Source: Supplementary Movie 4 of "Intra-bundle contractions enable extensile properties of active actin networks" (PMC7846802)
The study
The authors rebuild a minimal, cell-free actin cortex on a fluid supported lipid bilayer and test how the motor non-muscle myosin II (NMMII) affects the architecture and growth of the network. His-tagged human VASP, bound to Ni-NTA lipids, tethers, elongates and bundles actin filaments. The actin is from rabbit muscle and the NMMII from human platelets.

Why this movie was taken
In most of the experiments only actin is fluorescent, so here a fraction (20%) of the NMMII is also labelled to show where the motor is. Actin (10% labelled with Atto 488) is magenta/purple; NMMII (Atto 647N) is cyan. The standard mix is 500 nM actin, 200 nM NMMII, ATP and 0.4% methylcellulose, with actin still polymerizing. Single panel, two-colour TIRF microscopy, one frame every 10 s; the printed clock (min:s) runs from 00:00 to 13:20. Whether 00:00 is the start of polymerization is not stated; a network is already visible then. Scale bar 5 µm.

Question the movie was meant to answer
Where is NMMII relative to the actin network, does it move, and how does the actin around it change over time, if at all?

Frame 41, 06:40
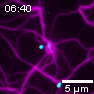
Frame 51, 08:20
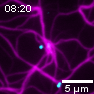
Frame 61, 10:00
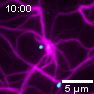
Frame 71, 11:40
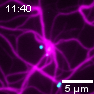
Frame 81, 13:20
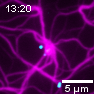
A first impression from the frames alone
Two NMMII assemblies in one actin mass move in different directions and draw closer. Seen: after the late spot appears at 11:00, the main patch moves mainly downward, while the spot slides mainly sideways toward the gap by about 0.7 µm. Their separation falls from roughly 1.1 to 0.9 µm, read off the frames. The bundles above do not shift. Inference: rigid translation of the whole mass cannot give this. Either each motor steps slowly on differently oriented filaments, or the packed actin shears internally. The approach could precede motor stacking or fusion.

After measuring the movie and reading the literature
Two myosin groups shift differently in one cluster
In the one labelled cluster filmed, a myosin patch turns and sinks while a nearby myosin spot slides sideways past the actin we can see, so the two end slightly closer; whether they are linked, and whether the patch moves through the actin or with it, cannot be told.

Limits first. This is one patch and one spot in one cluster of one movie (1 of 1); no other movie viewed carries labelled motors. The test for linkage between the two motors came out against it, and the actin under the patch is saturated, so whether the patch moves through actin or rides on it cannot be tested.

Myosin II pulls on actin, so where a cluster's motors go bears on how the cluster grows. The first reader saw two motor assemblies move in different directions and approach. The pixels agree. Against the immobile bright cluster, the late spot slides left 0.68 µm (about 0.5 µm without its first jump), the patch sinks 0.35 µm, and their separation falls from about 1.04 to 0.88 µm. The reference is stable to 0.06 px and nearby bundles shift less than 0.1 px. The separation had wandered as low as about 0.85 µm before, however, so the approach is modest.

Two facts extend the reading. The bright spot lights up in one step within about 1 px of a dim spot that can be followed from frame 12. And the patch turns: its long axis goes from about -17° early to 51-64° at the end under every mask tried, and the patch alone fits a 30° turn.

The first reader excluded rigid translation, rightly: it leaves 48% of the motor image unexplained on held-out frames. But rotation was not considered, and one rotation leaves only 5%, or 3% with 13% tightening. That does not prove one linked group. Two independent shifts leave about 5%, and an independent spot with a turning patch leaves 2.4%. The impressive shared trend in patch axis and bearing (r = 0.95) falls to 0.24 once trends are removed. Linked and independent motors are both open.

The spot can be compared with actin, because little beneath it is saturated. It moves about 0.25 µm/min while the actin edge in its row advances 0.05, and the actin peak there stays put. So the spot probably slips past visible actin. What drives it is inferred. Whether the spot's brightening hastened the turning is unresolved: the bearing sped up before, the axis not clearly so.

Supplementary Fig. 2 prints this field, with the tilted patch and displaced spot at 800 s, and calls the motors 'actively moving'; nothing is measured. The nearest paper opened, PMC9669029, already tracks translation and turning of myosin filaments in reconstituted actin. What is new is a single example in a swelling VASP/NMMII cluster. No fusion is seen.

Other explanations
1. Two independent assemblies stepping on differently oriented filaments, the patch also turning. For: lowest held-out residual (0.024, with one more parameter than rotation plus scale at 0.028), no detrended coupling; NMII filaments move processively in methylcellulose (PMC5829915). Against: no filament orientation can be read in the core; 3-4 nm/s is far below 133 nm/s for free NM2-A at 30 °C, though load may slow it. 0.35.
2. One loosely coupled group that turns and tightens. For: one rotation plus scale nearly matches the best fit with fewer parameters. Against: no frame-to-frame coupling; rigid turning fails earlier (residual 0.32, frames 17-19 to 50-52). 0.3.
3. Packed actin core turning or shearing and carrying the patch. For: core saturated, unreadable; left edge advances. Against: unsaturated actin shows no turn (0 to 0.8°; an imposed 10° drops correlation from about 0.99 to 0.83), but that test is dominated by anchored bundles. 0.25.
4. Binding and unbinding of labelled motors reshaping the patch. For: patch intensity varies about 800-1400 units. Against: smooth tracks. 0.1 alone, likely a contributor.
5. Drift, focus, bleed-through: excluded. <0.02.
6. Prelude to stacking or fusion: untested; separation is still 0.84 µm at the last frame.

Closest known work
NEAREST: PMC9669029 (passages opened): tracks position and angle of skeletal myosin thick filaments in reconstituted F-actin, with higher rotational motion in formin than branched networks, and pairwise motion correlations. Same: myosin translates and turns in actin. Differs: individual filaments, skeletal myosin, no swelling VASP/NMMII cluster. Left as new: only one example of a motor patch turning inside such a cluster.
PMC5829915 (passages opened): NM2 filaments move, flip orientation, meet, merge and split into stacks. Differs: fixed single actin filaments, faster.
PMC7175421 (passages opened): myosin II filaments flow into and within actomyosin clusters on a bilayer; orientation tracked. Differs: chicken breast muscle myosin, low-ATP contractile state.
PMC3545444 (passages opened): myofilaments move along and compact membrane-bound actin into foci.
PMC7846802 (source, opened): same field shown, not measured.
Not opened: PMC12867714 (chiral myosin XI; title and opening only).

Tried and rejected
- Coupling by correlation: rejected as evidence. Raw r = 0.95 (frames 67-81) and 0.87 (41-66) fall to 0.24 and 0.37 detrended, 0.14 and 0.08 in increments.
- Whole-image fit as proof of one group: rejected; independent models fit as well or better.
- Patch slip against actin: untestable, 93-100% saturated.
- Order of turning and brightening: mixed. The bearing speeds up at frame 60 using only frames before 67 (1.7 to 19.5°/min), but the axis does not: it runs 7.1 ± 1.5°/min over frames 56-66 and 19.1 ± 1.3 after. The brightening as a trigger is neither shown nor excluded.
- Spot as arrival at an unoccupied place: not supported, a dim precursor lies on the same track, but its intensity there is near the floor.
- Drift, focus, bleed-through: rejected.
- Axis control: the fixed lower-right cluster also changes, 32° to 26°, s.d. 3.2°, so axis angles carry an error of some degrees. Its centroid failed as a second position reference in most frames.
- Rotation of visible actin: none found, but the test is blind to the saturated core.

